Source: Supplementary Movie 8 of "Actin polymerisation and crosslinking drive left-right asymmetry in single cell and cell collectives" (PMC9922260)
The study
The authors confine human foreskin fibroblasts (HFF) to fibronectin micropatterns, perturb actin regulators by knockdown or drugs, and measure how actin fibres are oriented in single cells and how cells align in groups.

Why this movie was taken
It is part of the work on single elongated cells. One HFF cell sits on an elliptical pattern of aspect ratio 1:3 (about 27.5 by 84 µm), shown with the ellipse's long axis vertical on a black background. LifeAct (green) labels actin, including stress fibres, the bundles that run through the cell. Single panel; spinning-disc confocal, z-stacks shown as maximum projections. The cell is filmed for about an hour at 5-min intervals, then 20 nM latrunculin A, a drug that sequesters actin monomers, is added (time marked in the movie). Filming resumes 8 min later at 8-min intervals for about 12 h. The clock is hh:mm, from 00:00 to 12:39. No scale bar is visible in the first and last frames.

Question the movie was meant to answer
Does the orientation of stress fibres relative to the cell's long axis change after low-dose latrunculin A, and if so how and when?

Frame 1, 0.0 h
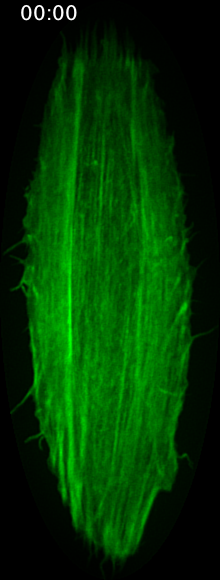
This fibroblast is held in an elongated shape by its fibronectin island, and it has built its contractile actin along that length, with a small shared lean to one side. LifeAct reports filamentous actin: long stress fibres run from pole to pole within a few degrees of the long axis, a few thick bundles standing out from a mesh of finer ones. About twice as much of the array leans from upper right to lower left as the other way, giving a mean tilt of about 4 degrees, strongest right of the midline and toward the lower pole. Both halves of the midsection share it and the cell body leans, if anything, slightly the other way, so outline alone does not explain it. Short protrusions fringe one pole, and thin retraction fibres or filopodia project from the flanks.

In fibroblasts generally, stress fibres are crosslinked actin bundles pulled by myosin II and anchored at integrin adhesions. Formins and other nucleators feed them from the monomer pool, while disassembly returns subunits. Tension along a narrow cell tends to favour lengthwise alignment, which is probably what keeps the tilt small; myosin and adhesions are not labelled here.

The cell is still untreated, so this is the baseline. Latrunculin A will sequester monomers, and at 20 nM it should trim polymerisation rather than abolish the network. The test is whether the fibres then keep this lean, lose order, or swing together to the opposite side.

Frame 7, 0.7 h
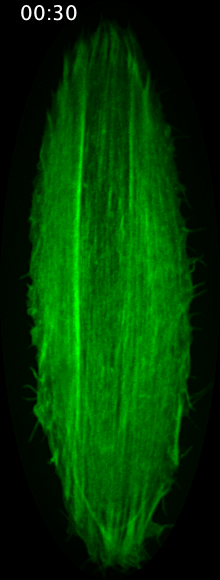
By the movie's clock this is 30 min in, so the fibroblast is still untreated, and it keeps both its axial order and its slight shared lean while the actin turns over. The most prominent stress fibre persists in every frame, nearly parallel to the long axis, with only a small sideways drift. The finer fibres carry the lean: on average they still run from upper right to lower left, about 3 degrees off the axis, in both the left and right halves of the cell.

Remodelling is concentrated at the ends and margins. The blunt pole advances about 3 µm in the first 10 min and fills out into a more tapered tip, while at the opposite pole the thick bundles along one flank thin and fibres come to converge on the tip in a V, with small protrusions around it. This probably reflects adhesions being rebuilt and tension redistributed as the cell fits its island, though adhesions are unlabelled. Flank filopodia and small ruffles come and go between frames, showing active cortical assembly.

This gives a useful control: half an hour of ordinary turnover eases the lean by only about a degree and does not change its side.

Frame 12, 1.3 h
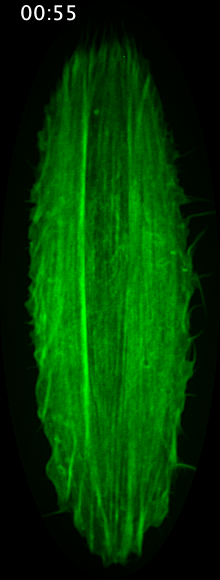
The fibroblast is still in its untreated baseline, and it keeps its lengthwise tension network while rebuilding it locally. The most prominent stress fibre survives throughout, but its lower half gradually slants a few degrees inward, so it is now slightly bowed. Together with fibres across the midline it converges on the narrowing pole, so the shared lean has faded there. Over the array as a whole the lean from upper right to lower left remains, at 2 to 3 degrees, clearest in the upper and middle parts of the left side.

The upper pole slowly draws back by 1 to 2 µm and becomes blunter, leaving faint fibres at its tip; some end adhesions probably slipped or were released under tension. At the other pole, the earlier V opens into several separate bundles ending side by side, and short oblique fibres appear beside a ruffling flank lobe. These probably connect to newly placed adhesions. The cell can therefore nucleate, anchor and remodel bundles freely. Without any drug the mean tilt has declined by about a degree in an hour, so a latrunculin effect would need to be faster, larger and shared across the array.

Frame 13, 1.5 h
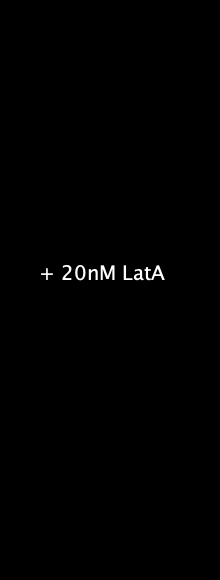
The fibroblast now receives latrunculin A, and this frame is only the marker for that addition, so no cellular response is visible yet. The last view before it, at 00:55 on the clock, fixes the starting state: mostly axial stress fibres with a mean lean of between 2 and 3 degrees from upper right to lower left, weakening slowly, and fibres converging on the lower pole.

Latrunculin A enters cells quickly and binds actin monomers, making them unavailable for assembly. At 20 nM it can occupy only a small share of a fibroblast's actin, which is typically present at micromolar levels or more. Growth at filament ends and nucleation sites will therefore probably slow modestly, while existing crosslinked, tensioned bundles persist for a while. Any reorientation would then come through turnover and sliding of fibres, rather than by collapse of the array.

Filming resumes 8 min later, so the very first response is missed.

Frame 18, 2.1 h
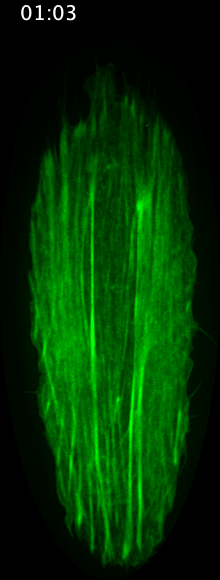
Eight minutes into latrunculin A (01:03 on the clock), the fibroblast has lost much of its upper pole and its shared lean, but still carries a full set of lengthwise stress fibres, so this dose has not collapsed the network. Before treatment the upper pole had receded by only 1 to 2 µm in 25 min. Across the addition it withdraws by several micrometres, most at its shoulders, and the cell's spread area falls by about 7%, leaving ragged fibre tips with hollows between them. A bundle right of the midline is newly thick and ends abruptly in a bright upper tip, probably an end that came free and shortened. The pole was already slipping, and adding medium may itself disturb a cell, so the drug is a likely but unproven trigger.

The mean tilt has dropped from nearly 3 degrees to almost zero. In the lower half, fibres on either side of the midline now lean toward each other and gather at the narrow pole; these mirror-like tilts cancel. The baseline lean has therefore gone without yet being replaced. Crosslinked bundles under tension probably outlast a small loss of free monomer because their subunits exchange slowly compared with those in protrusive actin. Thin filopodia or retraction fibres still project from the flank.

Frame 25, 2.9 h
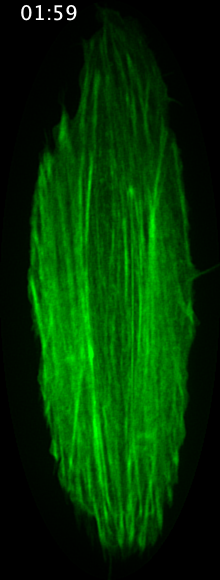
Within the first hour of latrunculin A, the fibroblast reverses the side to which its contractile actin leans, redistributing the fibres rather than losing them. The mean tilt passes through the long axis at about 01:11 to 01:19 and by 01:59 is about 3 degrees from upper left to lower right, close to a mirror image of the start of filming. This is several times faster than the drift before the drug, and by 01:59 the left side and much of the upper region lean this way, while fibres at lower right stay almost axial and a few still lean oppositely.

The two dominant bundles flanking the midline thin and break up: the straight one fades along its upper half by 01:27, and its partner gives way to several finer, roughly parallel fibres that also fill the sparse central zone. Bundles were also remodelled before treatment, so the drug is a probable contributor, perhaps by slowing replenishment of the thickest ones. The new lean thus grows partly by replacement of fibres.

The retracted upper pole steadily re-extends by about 8 µm across its bare fibronectin and draws out thin fibres behind it, while the opposite pole pulls back by about 2 µm. The monomer pool therefore still supports protrusion and new fibre assembly.

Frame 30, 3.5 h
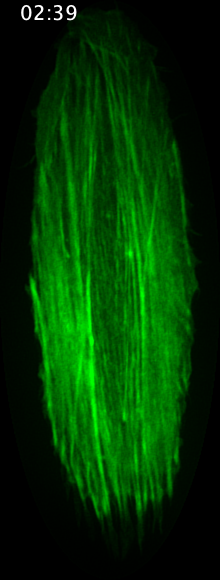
The fibroblast is shifting along its island about an hour and three quarters into latrunculin A, and its stress-fibre array deepens its reversed lean. The upper pole spreads and fills the bare notch on its left shoulder by 02:31 to 02:39, so monomer supply still supports protrusion. The opposite pole retracts by about 5 µm, leaving faint trailing fibres beyond the blunt bundle ends; its adhesions are probably slipping or releasing under tension.

Within the newly spread upper region, long fibres assemble or consolidate from the tip toward the right of the midline, upper ends to the left. The thick lower-left bundle leans the same way, and so now do many right-hand fibres; only the upper left stays nearly axial. The mean tilt goes from about 3 to nearly 5 degrees, already larger than the opposite lean before treatment. One oppositely tilted fibre at upper right persists, crossing the others.

Asymmetric spreading of the upper pole could add to the lean locally, but it appears in the midsection and lower pole too, so this is a swing of most of the array. Its timing fits the drug, though one cell cannot prove the cause.

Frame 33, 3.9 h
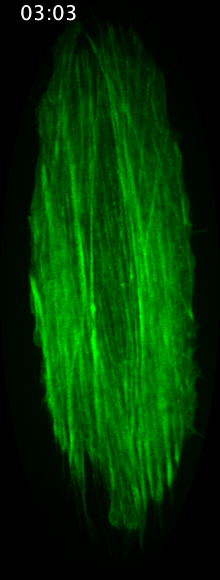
The fibroblast's reversed lean is consolidating: about two hours into latrunculin A, fibres at both poles and in the sparse centre run increasingly from upper left to lower right, on average more than 5 degrees off the axis. At the upper pole, an oblique fibre crosses the others at 02:47, then gives way to a fan of near-parallel fibres that feeds the long bundles right of the midline.

The opposite pole is remodelled fastest. The thick lower-left bundle loses its bright distal end between 02:55 and 03:03, and the left shoulder there withdraws, leaving thin trailing fibres. Meanwhile a small, rounded lobe extends right of the retracting shoulder, with slanted fibres entering it. Adhesions on the left have probably released while new ones to the right give bundles a new anchorage, so tilt may grow by replacing end points as well as by rotating existing fibres.

The opposing upper-right fibre persists but is thinner. Both halves of the midsection tilt by about the same amount, so asymmetric pole remodelling is unlikely to be the whole cause. Low-dose latrunculin A also induces actin swirling in keratinocytes, in the direction opposite to the spontaneous swirl of these fibroblasts (PMC6432717), so a drug-induced change of handedness is plausible here.

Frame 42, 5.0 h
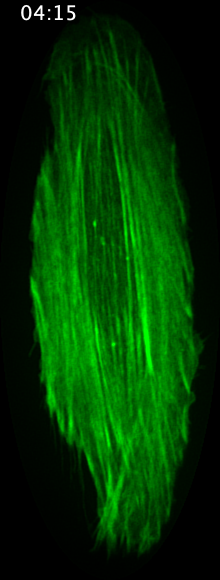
The fibroblast now carries the reversed lean through most of its array, more than three hours into latrunculin A, although one pole breaks the pattern. Long fibres across the centre and both flanks run from upper left to lower right by 03:35, at a mean tilt that holds steady between 5 and 6 degrees, and the opposing upper-right fibre no longer stands out. One thin, straight axial fibre is lost: from 03:11 its bright lower end separates from the bundle below and slides about 10 µm toward the upper pole by 03:51, probably drawn up under myosin tension after release. The fibre fades, but its end remains as a bright punctum in the sparse central zone.

Both poles keep remodelling. The upper left shoulder retracts while a thin lamella spreads back over it from 03:43. At the lower pole, the right-hand lobe extends, sweeps left across the tip, and by 04:07 to 04:15 holds bundles that cross the array with the opposite slant. These probably assembled or coalesced between new adhesions, showing that monomer still supports construction. Protrusion can thus set local angle against the prevailing lean, whose persistence elsewhere supports, but does not prove, a handed bias.

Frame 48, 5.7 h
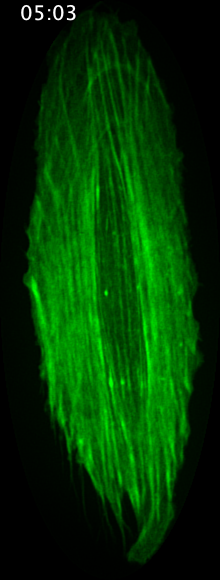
The fibroblast clears the main exception to its reversed lean while its lower pole collapses and regrows. The crossing, opposite-slant bundles there disperse from 04:23 and are gone by 04:31 as the pole retracts, leaving thin trailing fibres. What remains is a row of separate bundles running upper left to lower right, like the rest of the array, so that counter-slant was a short-lived product of protrusion. The mean tilt stays at 5 to 6 degrees. From 04:55 a new lobe grows from the tip and by 05:03 is a curved finger, so assembly continues four hours into latrunculin A.

At the upper pole, curved actin bundles cross the longitudinal fibres, one sitting deeper by 04:55. They resemble transverse arcs, which in spreading cells ride inward flow from the edge.

The sparse central zone and its bright actin puncta drift toward the lower pole after 04:31, the most prominent punctum by about 11 µm and one near the zone's lower end by about 6 µm in half an hour. This zone may overlie the unlabelled nucleus, with cytoskeleton and nucleus shifting together, though unequal travel means some puncta also slide within it. Its flanking bundles share the lean, strengthening the case for a whole-array bias, though not the drug's role.

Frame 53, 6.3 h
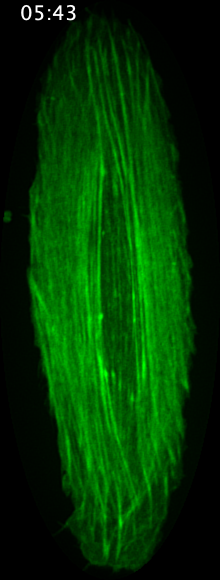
The fibroblast re-covers its lower pole, and the stress-fibre array extends into the regained area, keeping its reversed lean but at a slightly smaller angle. The finger broadens, curls left across the tip by 05:27 and fills out into a lamella by 05:35, so more than four and a half hours of latrunculin A still leaves enough monomer for rapid protrusion. The separate bundles above it lengthen into the lobe, probably onto new adhesions. One thin strand with the opposite slant, first seen along the finger's edge, persists across the tip, again tying counter-slant to protrusion.

By 05:43 long bundles on both sides of the sparse zone run from upper left to lower right, most clearly toward the poles and nearly axial alongside the zone. At the upper pole, the arc becomes prominent at 05:19 and then disappears, while crossing fibres on the left shoulder give way to a more parallel array. That local ordering does not raise the lean: the mean eases from above 5 to a little over 4 degrees, perhaps because a fully occupied outline lets fibres settle back toward the axis.

The prominent punctum travels a further 4 to 5 µm toward the lower pole until 05:27, then stops and begins to move back.

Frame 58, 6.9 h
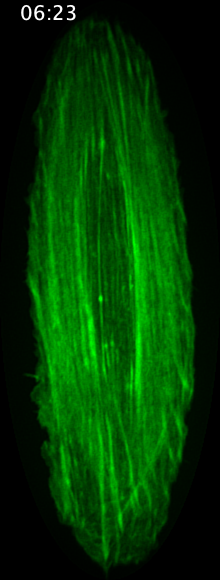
The fibroblast keeps its reversed lean in the upper half, right of the sparse zone, but its lower pole partly straightens, so the swing is not progressing steadily more than five hours into latrunculin A. Fibres from the upper tip to the right of the zone still run upper left to lower right, although they fade, while those at upper left are close to axial. Near the lower pole, central bundles extend into the lamella and become nearly axial by 06:15, while their right-hand neighbour stays slanted. There the mean tilt falls to about 2 degrees and then begins to recover. New or strengthened adhesions at the tip probably pull bundles straight.

A curved bundle spans this pole at 05:51, then frays into a fine mesh by 06:07. The counter-slanted strand lengthens up the right flank by 06:15, persisting longer than earlier ones. Ruffles spread along the lower left flank, where short, thick bundles with the prevailing slant form.

Left of the sparse zone, one bundle thins to a beaded strand as the zone opens around it. Local anchorage and turnover thus still compete with any handed bias.

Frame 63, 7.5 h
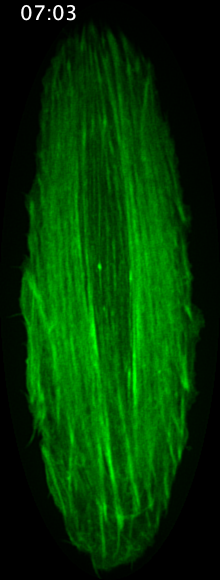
The fibroblast restores the reversed lean in its lower half more than six hours into latrunculin A, so the straightening there was a temporary departure. The counter-slanted strand along the lower right flank is gone by 06:39, and the nearly axial bundles by the tip give way to a set running from upper left to lower right, averaging about 6 degrees there. Left of the sparse zone, the separate bundles come to form a longer, continuous slanted band reaching toward the lower pole. Fibres have probably joined and re-anchored, although adhesions are unlabelled. The bundle on the zone's right stays nearly axial, so the tilt remains uneven.

The puncta in the sparse zone move together about 5 µm toward the upper pole, continuing their return after the earlier downward drift, while the beaded strand fades. This probably reflects a changed balance of pull along the cell.

On the lower left flank, ruffles become a fibre-containing margin outside the slanted edge bundle. Assembly thus continues, and the lean's recovery supports a persistent bias, though not the drug as its cause.

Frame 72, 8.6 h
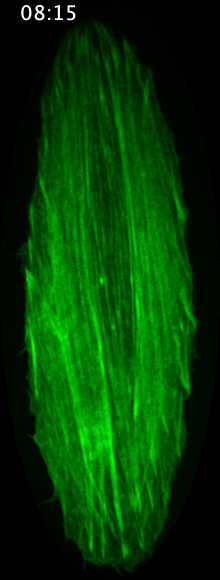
The fibroblast deepens its reversed lean more than seven hours into latrunculin A, extending it into the left flank by incorporating peripheral actin into the array. The mean tilt rises from about 5 to nearly 7 degrees over the interval, in both halves of the cell and at the upper pole. The ruffled left margin smooths, and its edge bundle splits into a Y by 07:19. The inner branch has lost its separate outline by 07:51, where a slanted band now lies, and by 08:15 a long bundle runs from this flank toward the lower pole. The branch probably moved inward and joined neighbouring fibres, though local disassembly and new growth could look similar.

Above the lower pole, a dense actin patch appears around 07:35 and persists between the slanted bundles, perhaps where fibres overlap or contract. Bundles then extend through the tip mesh, but several cross with the opposite slant from 07:51, so this pole remains the least ordered region.

The sparse zone narrows and gains fine fibres by 08:15. Short bundles on the lower right flank lean outward against the tapering outline, so cell shape alone does not explain the lean. The whole cell body barely changes its own axis meanwhile, so the fibres have turned within it; the drug's role is unproven.

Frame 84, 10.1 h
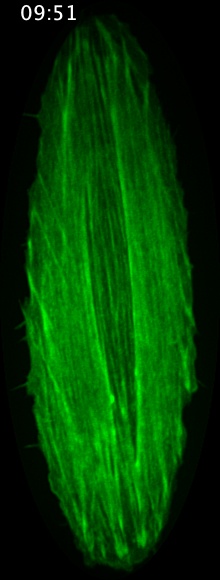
The fibroblast holds its reversed lean near the strongest seen so far, about 7 degrees on average nearly nine hours into latrunculin A, while its central sparse zone shifts toward the lower pole. The most prominent punctum there travels steadily in that direction, by about 17 µm, further than the zone's tapering lower end. Actin aggregates are therefore probably carried along or between bundles as well as with the zone and whatever lies beneath it, perhaps the nucleus.

The dense patch above the lower pole loosens into parallel fibres by 08:47 and loses its outline by 09:03, so it was transient, probably a local contraction or overlap that relaxed. On the left flank, slanted fibres become distinct by 09:35 and reach inward from the margin, again adding to the lean from the periphery.

The lower pole now joins the lean, most strongly on its left, with only a few fibres at the right edge of the tip following the taper inward. The upper pole keeps an exception: a bundle strengthens along its left shoulder with the opposite slant. The lean is thus maintained through continuing turnover, with the drug's role still unproven.

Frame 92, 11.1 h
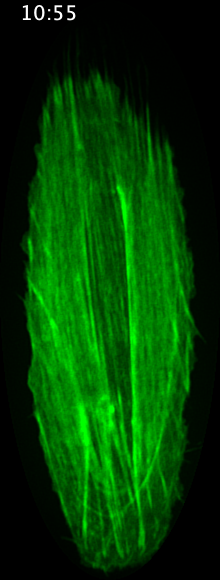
The fibroblast loses hold of its upper pole nearly ten hours into latrunculin A, and its contractile array shortens toward the other end. The pole draws back by about 6 µm between 10:15 and 10:47, a little over 1 µm per frame and fastest in the last step, leaving thin retraction fibres on the fibronectin. In that last step, the long bundle right of the sparse zone loses its upper continuation and by 10:47 ends in a thick, hooked tip. It probably detached or broke under myosin tension and recoiled, thickening as it shortened. Reduced actin renewal could weaken such anchorage, but this pole also slipped before the drug.

Toward the lower pole, a left bundle thickens by 10:47 and bends from slanted to nearly axial, while a curved, counter-slanted strand appears on the right, probably as load and anchorage shift. The punctum stops advancing after 10:15.

The counter-slanted bundle on the upper left shoulder disappears, and fibres there now share the lean. The lean survives retraction in the midsection but becomes lopsided: the left half holds at about 8 degrees while the right half relaxes toward 5.

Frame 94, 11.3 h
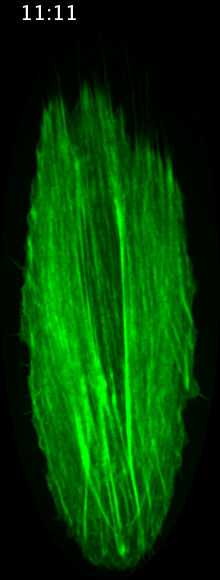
The fibroblast brings its lower array back into the reversed lean about ten hours into latrunculin A, even as its upper pole keeps slipping. The thick left bundle, recently bent to axial, gains a slanted branch by 11:03. By 11:11 it runs almost straight into that branch and several bundles converge on the lower tip, while its axial branch thins. The counter-slanted strand on the right loses its connection near the tip by 11:03 and then disappears. Load has probably passed from released anchors to adhesions clustered at the tip, though adhesions are unlabelled.

The upper pole retracts slightly more slowly now, by about 2 µm, and splits into separate fibre-ended lobes. The hooked bundle end straightens by 11:11 and lines up with fibres slanting into the central lobe, suggesting that recoiled actin rejoins the array. The punctum moves back toward the upper pole, mostly by 11:03.

The lean thus recovers from another local disruption at the lower pole, rising there from between 5 and 6 to about 8 degrees. It does not become more even, since the right midsection keeps relaxing toward the axis. That favours a persistent bias, though one cell cannot assign it to the drug.

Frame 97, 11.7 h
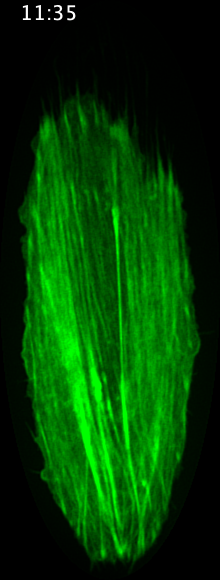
The fibroblast gathers its lower-left actin into one strongly leaning bundle more than ten and a half hours into latrunculin A. A separate slanted strand appears beside the thick left bundle at 11:19, closes in by 11:27 and is no longer distinct by 11:35. A broad, straight band then runs from the left flank to the lower tip, with only a thin axial fibre beside it. Fibres have probably been drawn together by crosslinking and myosin, so lean here grows by merging as well as re-anchoring.

The long bundle right of the sparse zone thins along its middle and tilts slightly with the prevailing lean, perhaps because it is losing or stretching actin. Fine slanted fibres now cross the zone more clearly.

The upper pole retracts further until 11:27, then a thin lamella bulges from its centre, so assembly persists. At the lower right, a counter-slanted bundle strengthens, partly following the taper. The lean thus deepens on the left but remains uneven across the cell.

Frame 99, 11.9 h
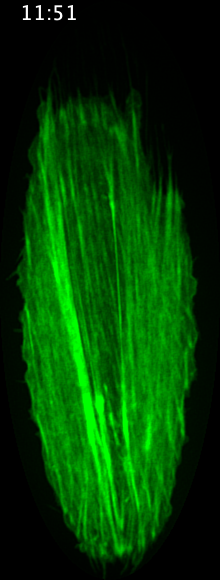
The fibroblast condenses its left-side actin into one long, leaning cable almost eleven hours into latrunculin A. The broad, diffuse band narrows by 11:43, and by 11:51 it is a compact bundle running from the upper left shoulder nearly to the lower tip. Crosslinking and myosin pull have probably zipped fibres together and into line. The lean now spans much of the cell's length, but its angle does not increase; the cable's lower half is, if anything, slightly more axial.

Opposing and axial elements weaken. The lower right counter-slanted bundle is reduced to a short segment, while the thin axial fibre at lower left becomes indistinct. The long bundle right of the sparse zone fades further along its middle. Beside the cable, a bright node shortens and slides a few micrometres toward the lower pole, suggesting contraction along its strand.

The upper lamella broadens between the shoulders although the right shoulder slips back, so assembly persists. Fibres on the right flank remain nearly axial, leaving the lean uneven.

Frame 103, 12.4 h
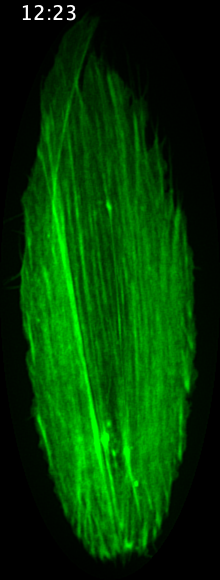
The fibroblast regains its upper pole nearly eleven and a half hours into latrunculin A, while its leaning left cable thins without changing angle. Several separate protrusions extend by 11:59. The left one then advances furthest, and the right shoulder fills in, so the cell still has enough monomer for rapid spreading. Fine slanted fibres follow into the central part of this region, extending the prevailing lean.

The exception is a straight strand along the new lobe, distinct by 12:23, that runs with the opposite slant and meets the cable's upper end, bending its line of pull. The lobe's tip probably gives the cable a second anchorage, again linking counter-slant to protrusion.

The long bundle right of the sparse zone fades through its middle into separate ends. Its lower end and the node beside the cable move toward the lower pole, the node by about 5 µm, probably carried by contraction or recoil. Right-flank fibres stay nearly axial, so the lean persists but does not increase.

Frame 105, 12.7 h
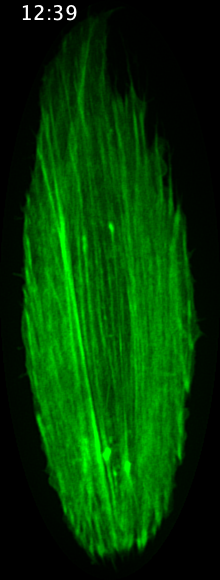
The fibroblast re-anchors its leaning cable on the left shoulder as filming ends, more than eleven and a half hours into latrunculin A. The counter-slanted strand kinks and parts from the cable by 12:31. By 12:39 its lower part runs into fibres with the prevailing lean, while two slanted branches link the cable to the shoulder. Any second anchorage at the lobe tip was therefore brief. The cable thins further, yet keeps its angle.

Fibres fill the upper lobe, but the right shoulder retracts, leaving thin retraction fibres. The two lower nodes and the upper punctum all move 2–3 µm toward the lower pole, probably with shared flow or contraction of the array.

Overall, the array reversed its tilt. A mean lean of 3 to 4 degrees from upper right to lower left before treatment passed through the axis within about 25 min of latrunculin A and reached 5 degrees the other way in about two hours. It was about 7 degrees from 08:15 to 10:47 and is still about 5 now, with the right half closer to axial than the left. The timing and the change of side strongly suggest a latrunculin effect, but one cell without its own untreated long-term control cannot prove it.

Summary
This fibroblast balances stress fibre tension against a narrow adhesive outline, while actin turnover continually renews its fibres and edges. Before the drug (00:00–00:55), LifeAct shows a mostly axial array with a mean lean of about 3 to 4 degrees, upper right to lower left, weakening slowly. Latrunculin A at 20 nM does not collapse it, but across the addition the upper pole withdraws by several micrometres and the lean drops almost to zero (01:03). Over the next hour thick bundles thin into finer ones, the upper pole re-extends, and the lean changes side at 01:11–01:19. It reaches about 5 degrees, upper left to lower right, by 02:39–03:03. It then persists through counter-slanted bundles (04:07–04:31) and partial straightening (05:51–06:15), and deepens to about 7 degrees by 08:15. At 10:15–10:47 the upper pole retracts and one long bundle recoils. By 11:51 left-side actin condenses into a leaning cable, which survives, thinner, to 12:39. Adhesion rebuilding and myosin pull probably drive these changes, but neither is labelled.

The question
Yes: the orientation reverses, although cause rests on timing in one cell. The mean tilt is +3.8 degrees at 00:00 and +2.7 at 00:55 (positive is upper right to lower left), +0.6 at 01:03, crosses zero by about 25 min after the drug, and is −2.9 at 01:59 and −5.4 at 03:03. After a plateau that dips to about −4 near 06:15, it is about −7 from 08:15 to 10:47 and −5.1 at 12:39, when the right half (about −3) is closer to axial than the left (about −7). The early change runs at 3 to 4 degrees per hour, against about 1 before the drug, and is shared by the midsection and both poles. Fibres change by replacement, merging and re-anchoring as well as tilting. This cell has under an hour of its own baseline. However, an untreated fibroblast filmed for 17 h on a 1:2 ellipse in the same study kept its pre-drug-like lean, which grew, and circular fibroblasts reversed their swirl about an hour after the same dose. Low-dose latrunculin A also reverses myoblast alignment (PMC10942803) and drives clockwise swirling in keratinocytes, opposite to untreated fibroblasts (PMC6432717). A drug effect is therefore likely.

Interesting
Counter-slanted fibres, which after the drug have the original direction, arise mostly at newly protruding poles and usually disappear within an hour or so (04:07–04:31, 12:23–12:31). New adhesions may set local angle before the wider array overrides them. Moderately sure of the association, not of the mechanism. Test: image paxillin with LifeAct and trigger protrusion locally with photoactivatable Rac.

A central actin-sparse zone, distinct by about 03:27, shifts along the cell. Its most prominent punctum began as the free end of a released fibre (03:11–03:51) and then travels both ways, by 11 µm (04:31–05:03) and 17 µm (08:15–09:51) toward the lower pole. The zone may mark the nucleus beneath thinned dorsal fibres, moved by unequal pull from the poles. Sure of the motion, unsure of the identity. Test: label the nucleus, inspect z-slices and cut bundles on one side.

Diffuse left-side fibres condense into one cable within about 30 minutes (11:19–11:51), after the recoil. Load shed by released anchors may recruit neighbouring fibres. Sure of the condensation, speculative about the cause. Test: sever the opposite bundle by laser, measure traction, and repeat with myosin partly inhibited.

